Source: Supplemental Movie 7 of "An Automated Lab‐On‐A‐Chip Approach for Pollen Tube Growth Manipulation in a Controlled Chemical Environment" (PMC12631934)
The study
The authors grow single Lilium longiflorum (lily) pollen tubes in a microfluidic chip whose main channel (400 µm wide, 35 µm high) carries parallel laminar streams of growth medium with different Ca2+ concentrations, and study how the tubes grow in these surroundings.

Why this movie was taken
It is one of the manual experiments, in which an operator adjusts the relative flow rates by syringe pump, at constant total flow, to place the boundary (interface) between streams near the tube tip. The middle stream has 130 µM Ca2+ (optimal medium), the side streams 20 mM. Single-panel greyscale fluorescence: the tube is stained with Calcium Green-1 AM (CaGreen, intracellular calcium indicator); Fluo-3 reports free Ca2+ in the medium and makes the side streams distinguishable from the middle one. The movie opens with a text card. Playback is sped up 120 times; experiments were recorded at one frame every 3–5 s. Scale bar 100 µm.

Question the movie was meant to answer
How does the growth direction of the tube relate to the position of the stream interface relative to its tip when the flows are set by hand?

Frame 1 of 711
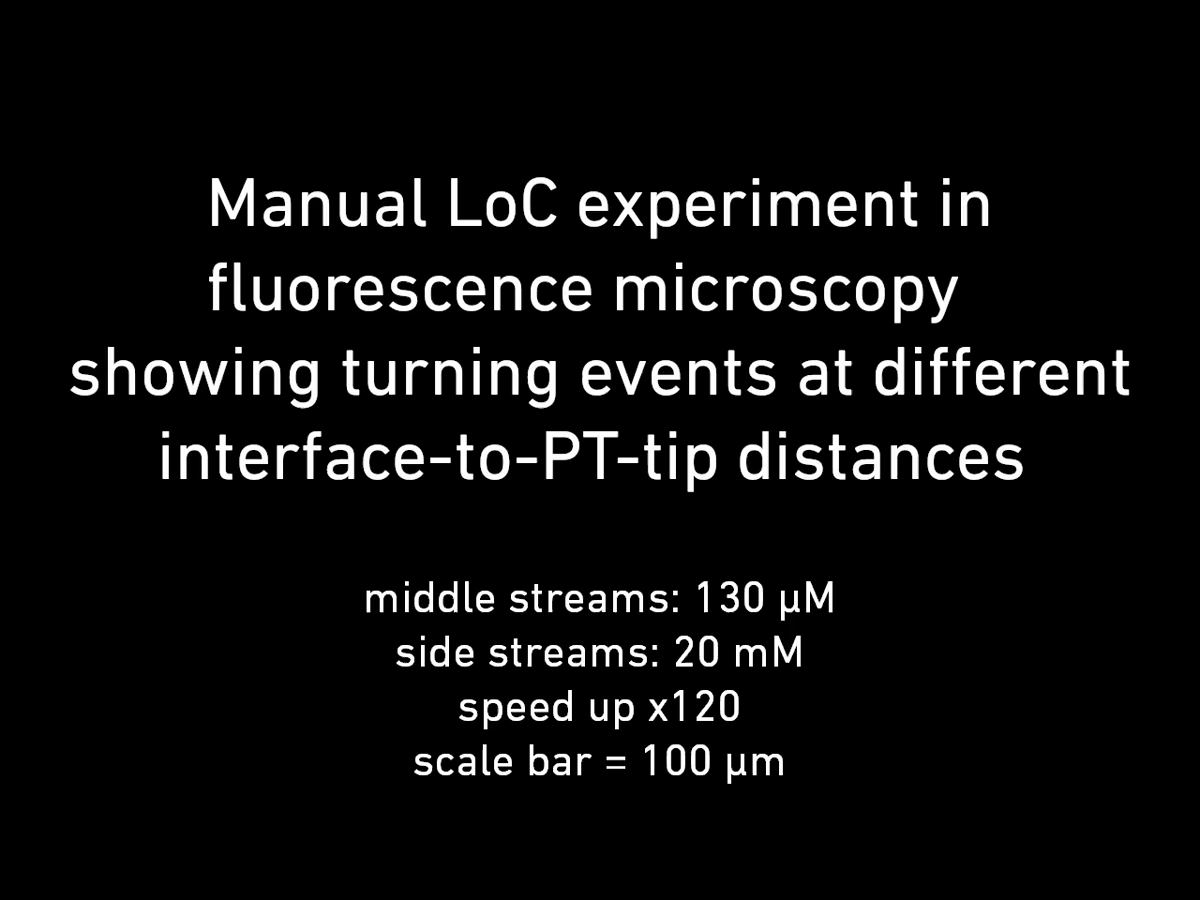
A lily pollen tube is a single cell that elongates only at its apex, where secretory vesicles, delivered along actin, fuse and add membrane and soft pectin wall. In lily tubes studied elsewhere, Ca2+ enters at the tip and maintains a steep, often oscillating cytosolic gradient that helps control actin turnover and exocytosis, while Ca2+ outside the cell also cross-links de-esterified pectin and stiffens the wall. Turgor drives expansion wherever the apical wall yields, so a tube turns when secretion or wall yielding becomes uneven across the dome.

Here the medium supplies that asymmetry: a middle stream at 130 µM Ca2+, optimal for growth, runs beside streams at 20 mM, about 150-fold higher. Moving their interface tests how close the step must come to the tip before the cell changes course. If 20 mM stiffens the exposed flank or disturbs Ca2+ entry there, the tube should probably bend back toward the middle stream. Calcium Green-1 reports Ca2+ inside the tube, and Fluo-3 marks the high-Ca2+ medium.

This frame is only the title card, so the tube's growth, heading and calcium state cannot yet be judged. The card promises turning events at different interface-to-tip distances, but none has been shown.

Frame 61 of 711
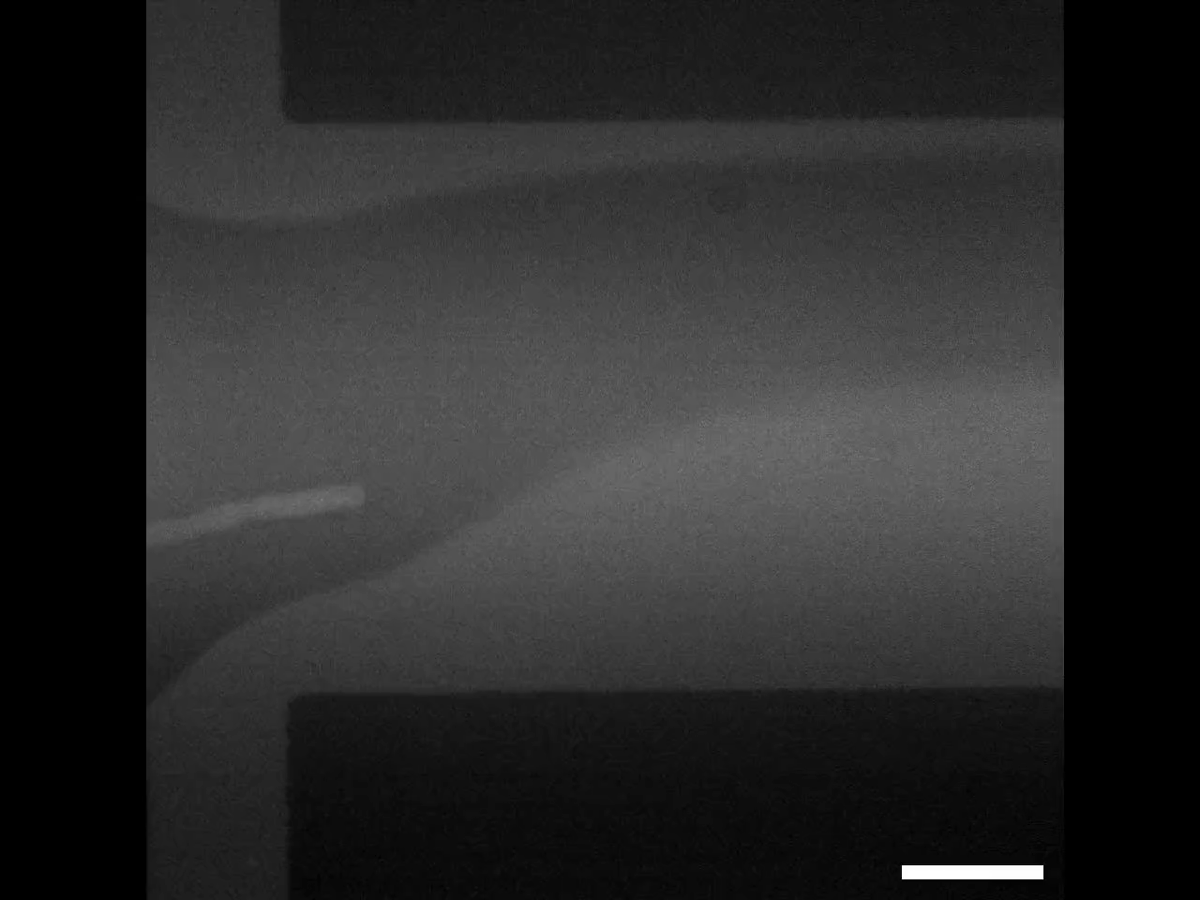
The pollen tube has extended into the mouth of the main channel and sits entirely in the 130 µM stream. Its tip should therefore be bathed in near-optimal Ca2+ on all sides. The tip is about 55 µm, or three to four tube widths, from the nearest Fluo-3-marked 20 mM boundary. That boundary slants across the tube's path, so growth straight ahead would meet it after roughly 110 µm, within about 10 min at rates typical of lily tubes in vitro. The high-Ca2+ flank would be reached first, giving one side of the dome the stronger stimulus.

The shank curves gently, recording earlier small shifts in the site of apical expansion, but with no earlier view of the tube this cannot be called a response to Ca2+. Calcium Green-1 signal appears fairly even along the shank. The tip gradient known from other work is not resolved here, and a non-ratiometric dye in widefield could easily hide it. Growth and turning cannot be judged from this single view.

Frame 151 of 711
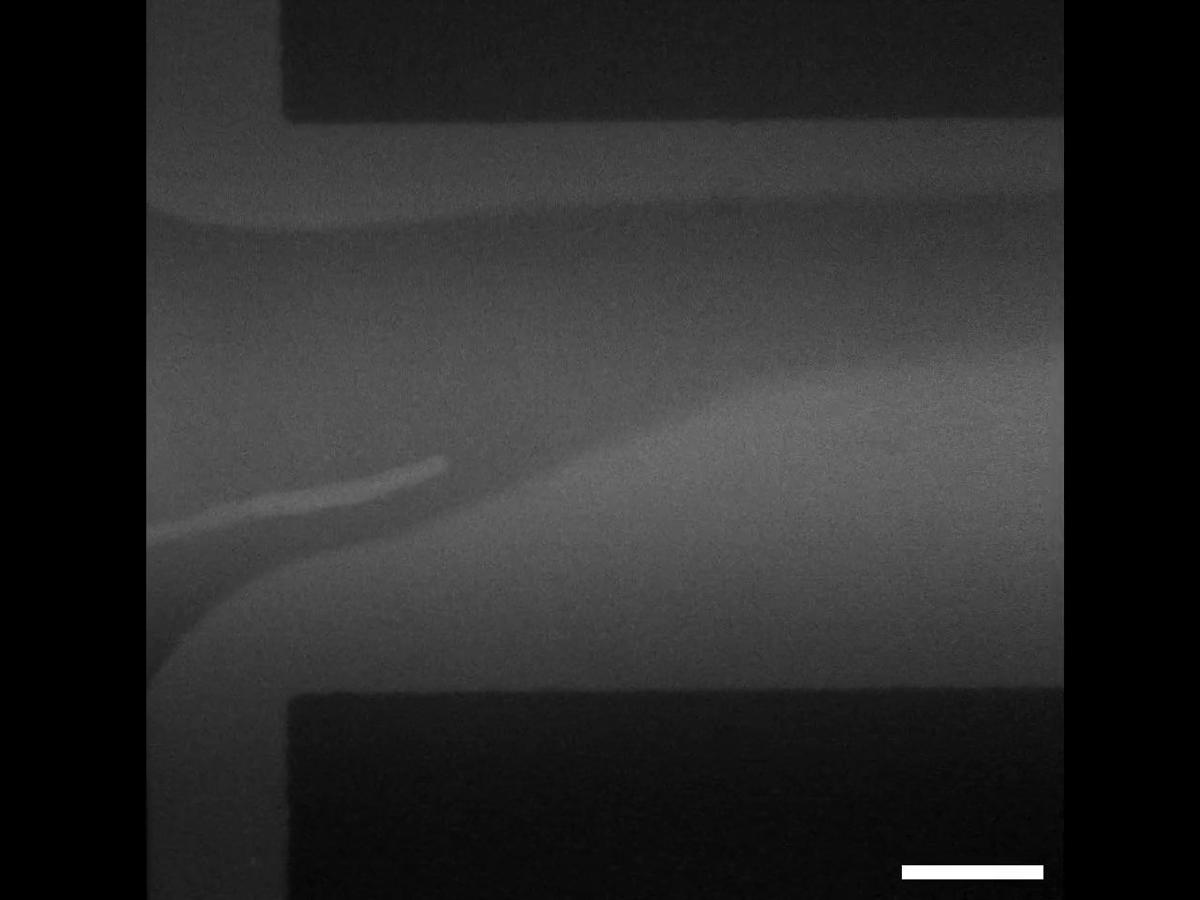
The tube keeps elongating and turns away from the 20 mM Ca2+ side, with no obvious pause. The tip advances about 63 µm in roughly 6 min at a nearly even pace, near 10 µm/min. The operator first swept the high-Ca2+ boundary in until it lay only about 10–15 µm from the dome, covering the near flank and the path ahead. It stayed closer than 20 µm for well under a minute and was then drawn back to about 33 µm. The heading shifts some 10–15°, starting within about a minute of the closest approach, and leaves the tube growing roughly parallel to the boundary, about 35 µm away.

The older shank stays in place, so the bend was built by uneven expansion at the apex rather than by flow pushing the tube. The visible boundary never crosses the tip. If Ca2+ is the cue, the dome is probably sensing its diffusive fringe, with yielding or secretion reduced on the nearer flank. Streamlines tilt the same way, and natural wandering could also give a bend this small. Calcium Green-1 shows no clear asymmetry.

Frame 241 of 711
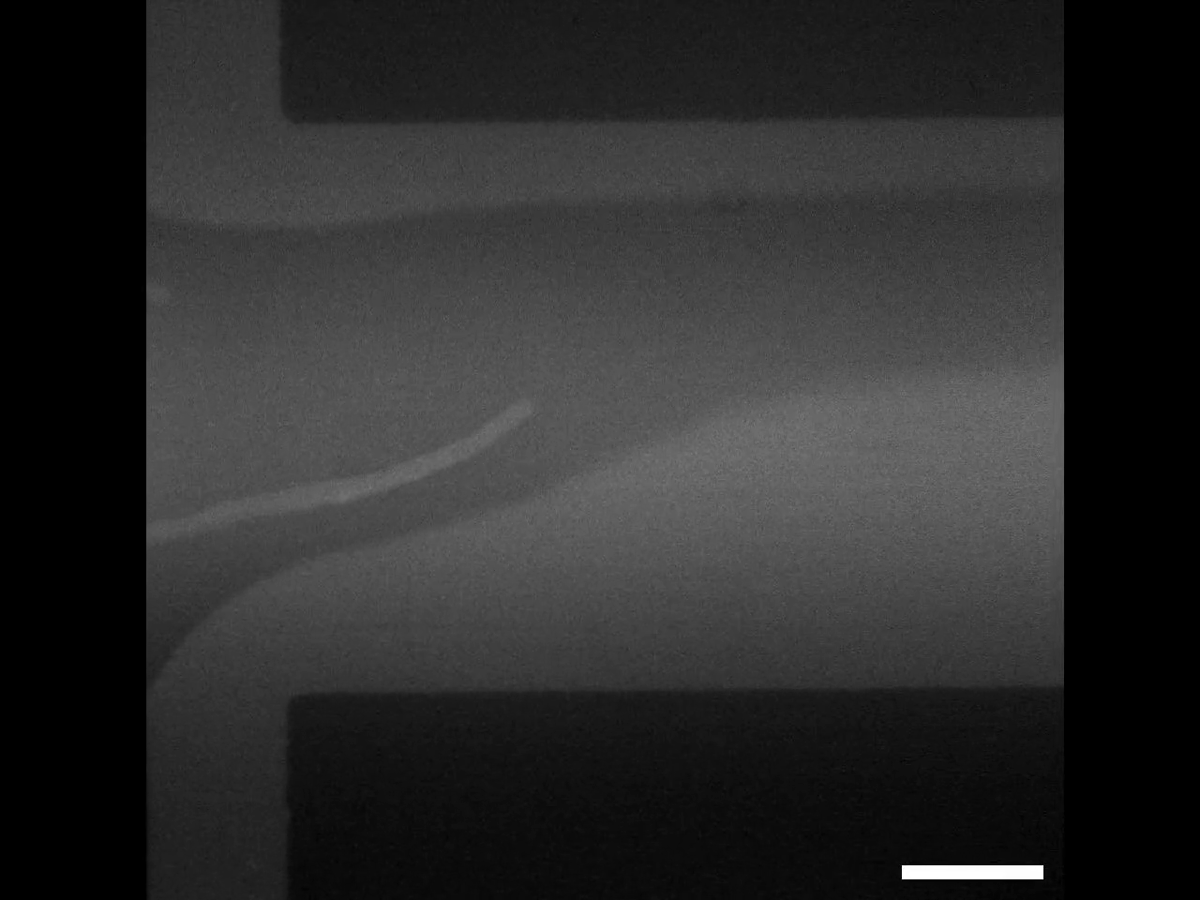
The tube continues to turn away from the high-Ca2+ stream while elongating without a visible pause. Its apex gains about 73 µm in roughly 6 min, near 12 µm/min, so any inhibition is local reorientation rather than arrest. The heading swings another 10°, to slightly more than 30°, and now diverges from the boundary instead of paralleling it. The gap holds near 33 µm at first, then widens to about 55 µm, mostly because the tube grows away and partly because the boundary recedes slightly.

The tube now points across the flow as well, which weakens the idea that it simply follows streamlines. The older curve stays fixed, so the site of maximal apical expansion is still displaced toward the middle stream. Turning persists as the step becomes more distant, perhaps because secretion and actin polarity repolarise slowly, though spontaneous wandering remains possible. Calcium Green-1 still shows no resolvable tip asymmetry. A second tube tip is probably just entering upstream within the middle stream.

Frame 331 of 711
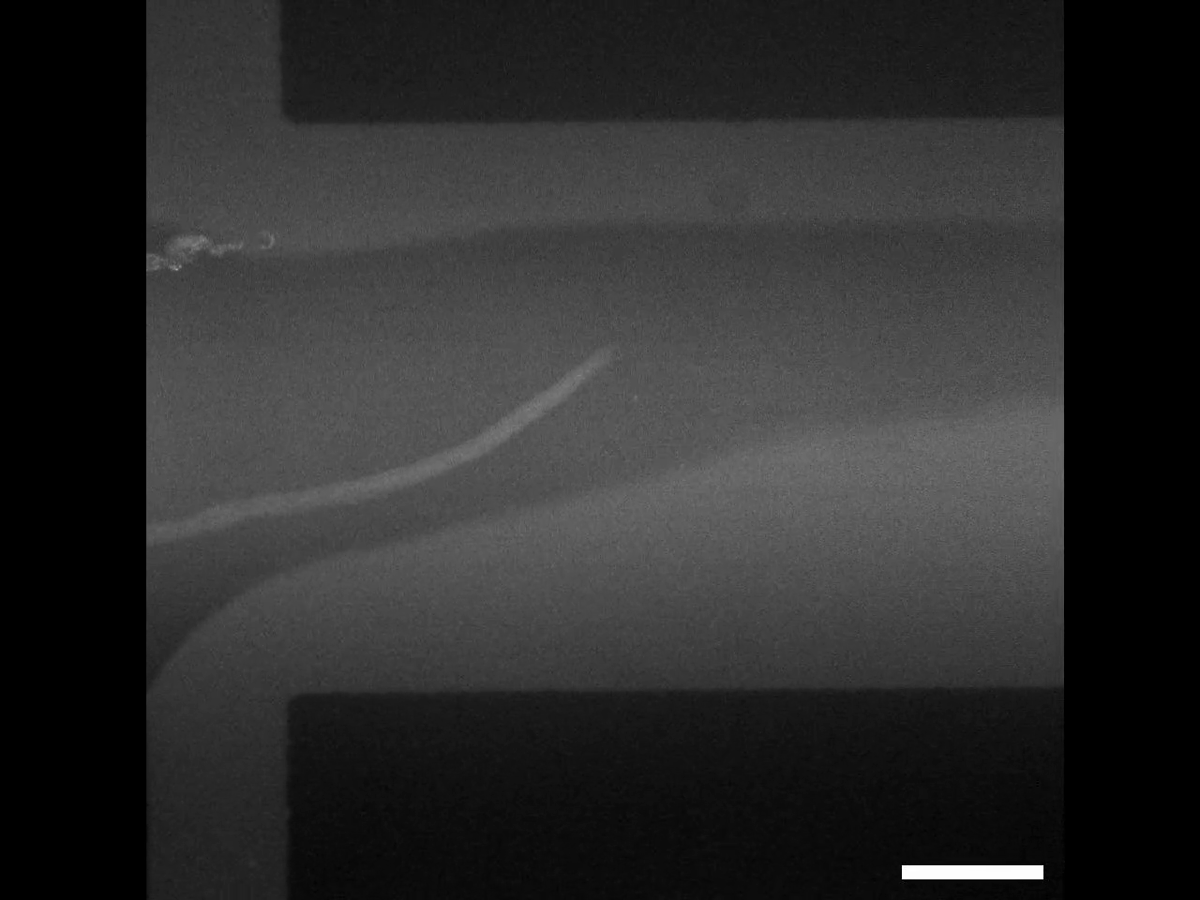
The tube has largely stopped turning and is now growing nearly straight toward mid-stream. Its apex advances steadily by about 70 µm in 6 min, again near 12 µm/min, and the newest shank drifts only from just over 30° to about 40°. Secretion and wall yielding are therefore probably close to symmetric again about the new axis, with the earlier bend preserved in non-expanding wall.

The straightening coincides with loss of the one-sided cue: the near 20 mM boundary recedes while the opposite one moves inward, leaving the tip roughly 90 µm from each. The tube does not swing back to its original heading, which fits an apex that keeps its polarity until newly challenged. Timing alone does not prove Ca2+ caused either phase.

The second tip behaves like a growing tube for a little over a minute, lengthening at about 12 µm/min, then vanishes within about 8 s. Granular material appears a little over a minute later upstream, near the opposite boundary, and stays there. Sudden loss of a stained tip followed by debris suggests a burst tube, but the rupture itself is not seen, and the tube could instead have been pushed out of view.

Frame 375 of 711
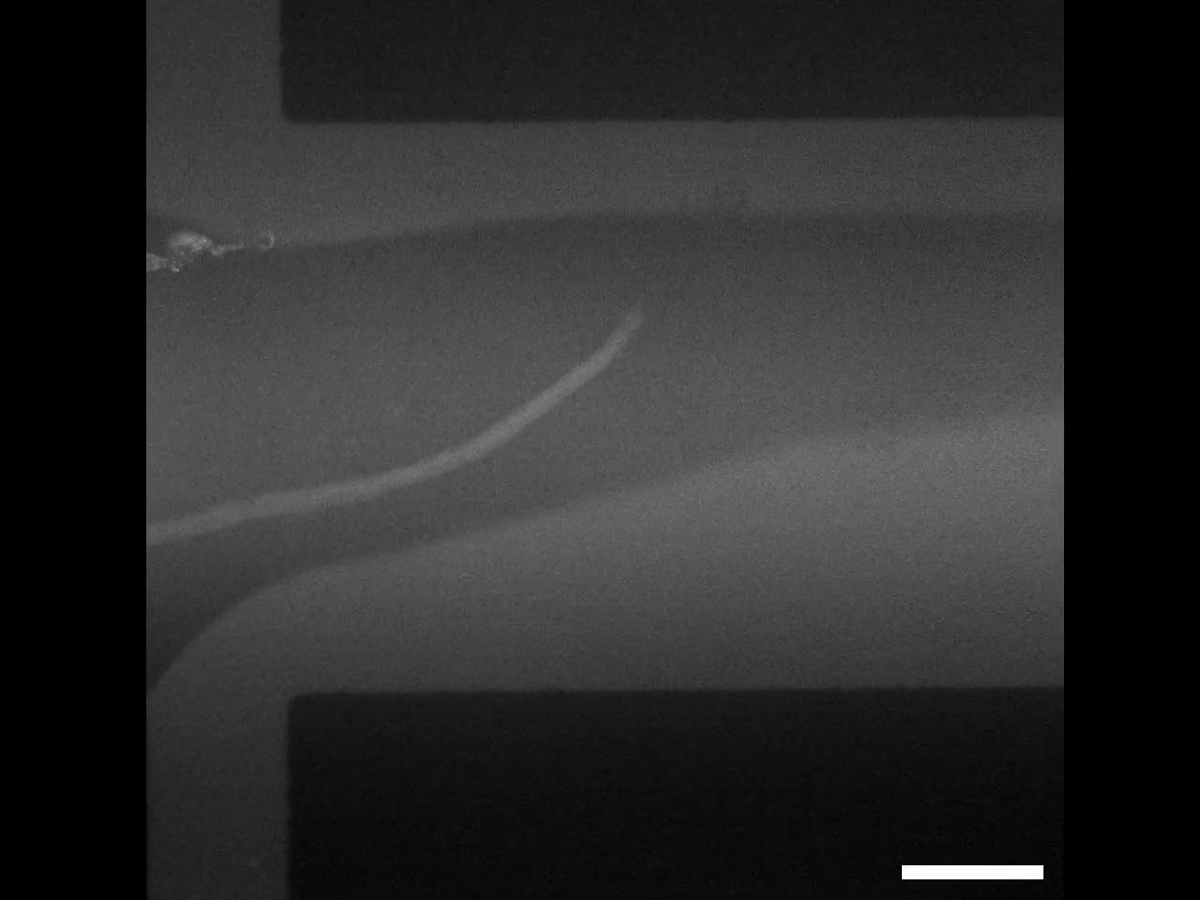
The tube has started turning again, steering farther away from its original near boundary and toward the opposite 20 mM stream, so the straightening I described was only temporary. In about 3 min the apex adds roughly 30 µm, near 10 µm/min, with no clear pause. Its newest segment swings to about 50–55°, while the shank behind keeps its shallower course. Secretion or wall yielding has therefore probably shifted again to one side of the dome.

This turn is hard to explain as simple avoidance of high Ca2+. The tip is now about 115 µm from the boundary it is leaving and roughly 70 µm from the one it is approaching, and both boundaries stay nearly in place. A slow after-effect of the earlier exposure, attraction toward a weak gradient, or spontaneous wandering could each produce it. Wandering gains weight because the bend starts without a new close challenge. Calcium Green-1 again resolves no tip asymmetry to separate these options.

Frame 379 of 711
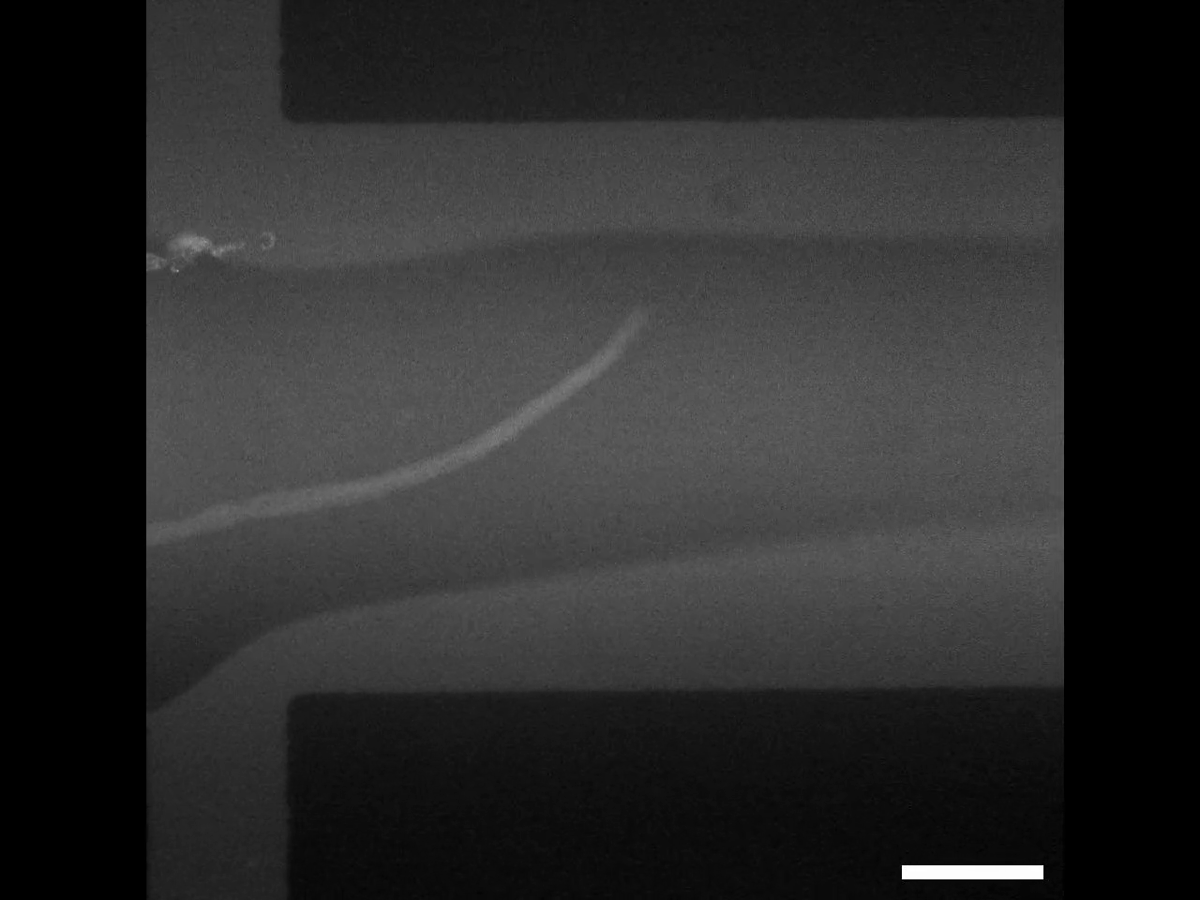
The tube has not yet answered a new challenge: its surroundings changed within about 16 s, while its apex grew only a few µm and kept its heading of roughly 50–55°. The operator first drew back the 20 mM boundary the tube had been leaving, so its gap from the tip grew from about 120 to 180 µm. The opposite boundary then moved in, cutting the gap ahead from about 70 to 55 µm. The tip remains in the 130 µM stream.

The lack of response is expected. A turn must be built from new apical wall, and growth this small is a fraction of one tube width. The shank also holds its shape as the streams shift, so the flow change does not visibly bend the tube.

This sets up a better test of the earlier turns. If high Ca2+ repels, the tube should bend back within minutes; continued approach would favour wandering, attraction or a slow after-effect. On its present course it would meet the boundary in roughly 6–7 min.

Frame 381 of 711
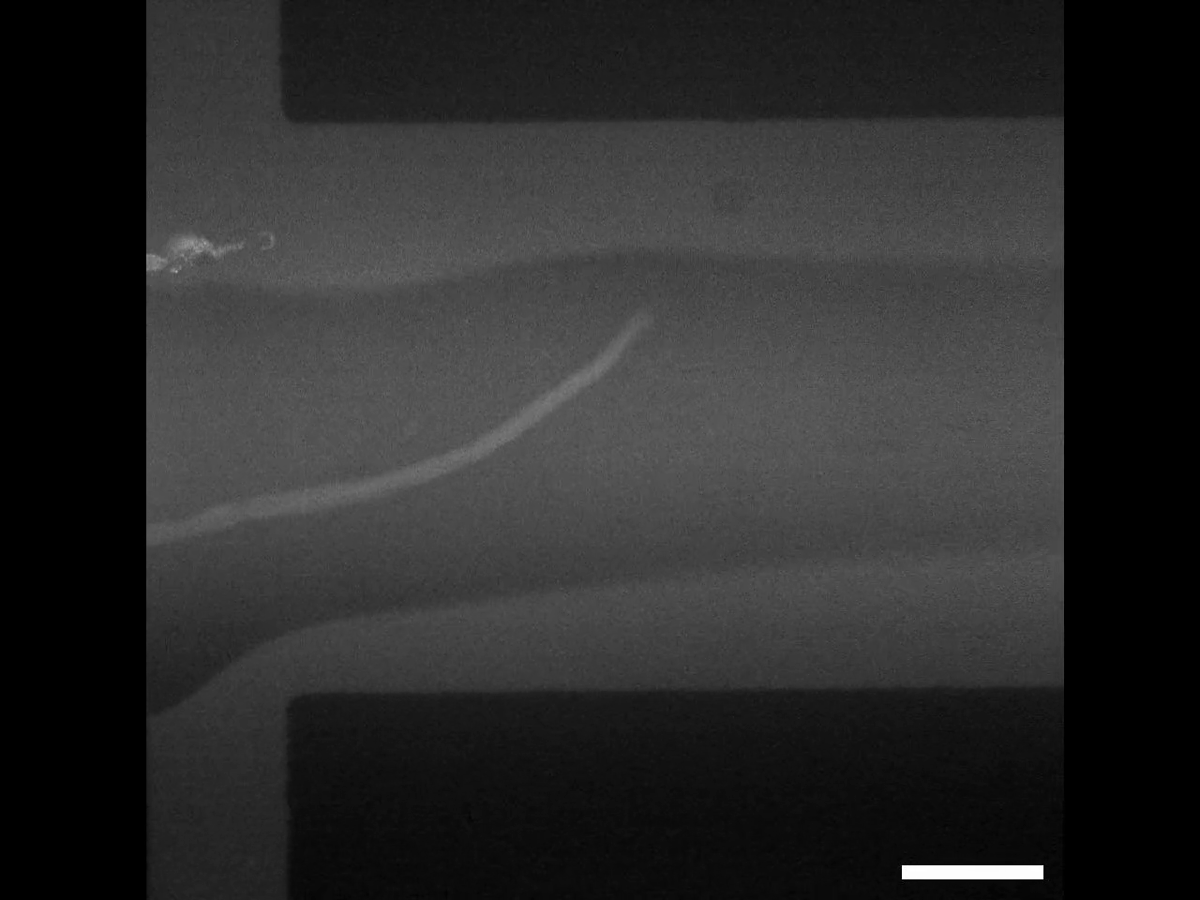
The tube has not yet answered with growth; its surroundings have changed, and the flow has barely begun to nudge it. Over about 8 s the operator moved the whole 130 µM stream away from the tip's leading side. The 20 mM boundary ahead came closer, cutting the gap from about 55 to 45 µm, while the boundary behind withdrew from about 180 to 190 µm. The near-tip shank is carried only about 2 µm with the shifting streams, a passive displacement, and the heading stays at roughly 50–55°. At its recent pace, the apex would add little more than 1 µm in this time, too little wall to show a turn or a pause.

The dome now faces a more one-sided challenge. Ca2+ diffuses faster than the dye that marks it, so the ion's fringe probably reaches somewhat beyond the visible edge, though whether it reaches the tip cannot be seen. Calcium Green-1 shows no change beyond noise, so there is no sign yet of altered Ca2+ entry. The test of avoidance remains open.

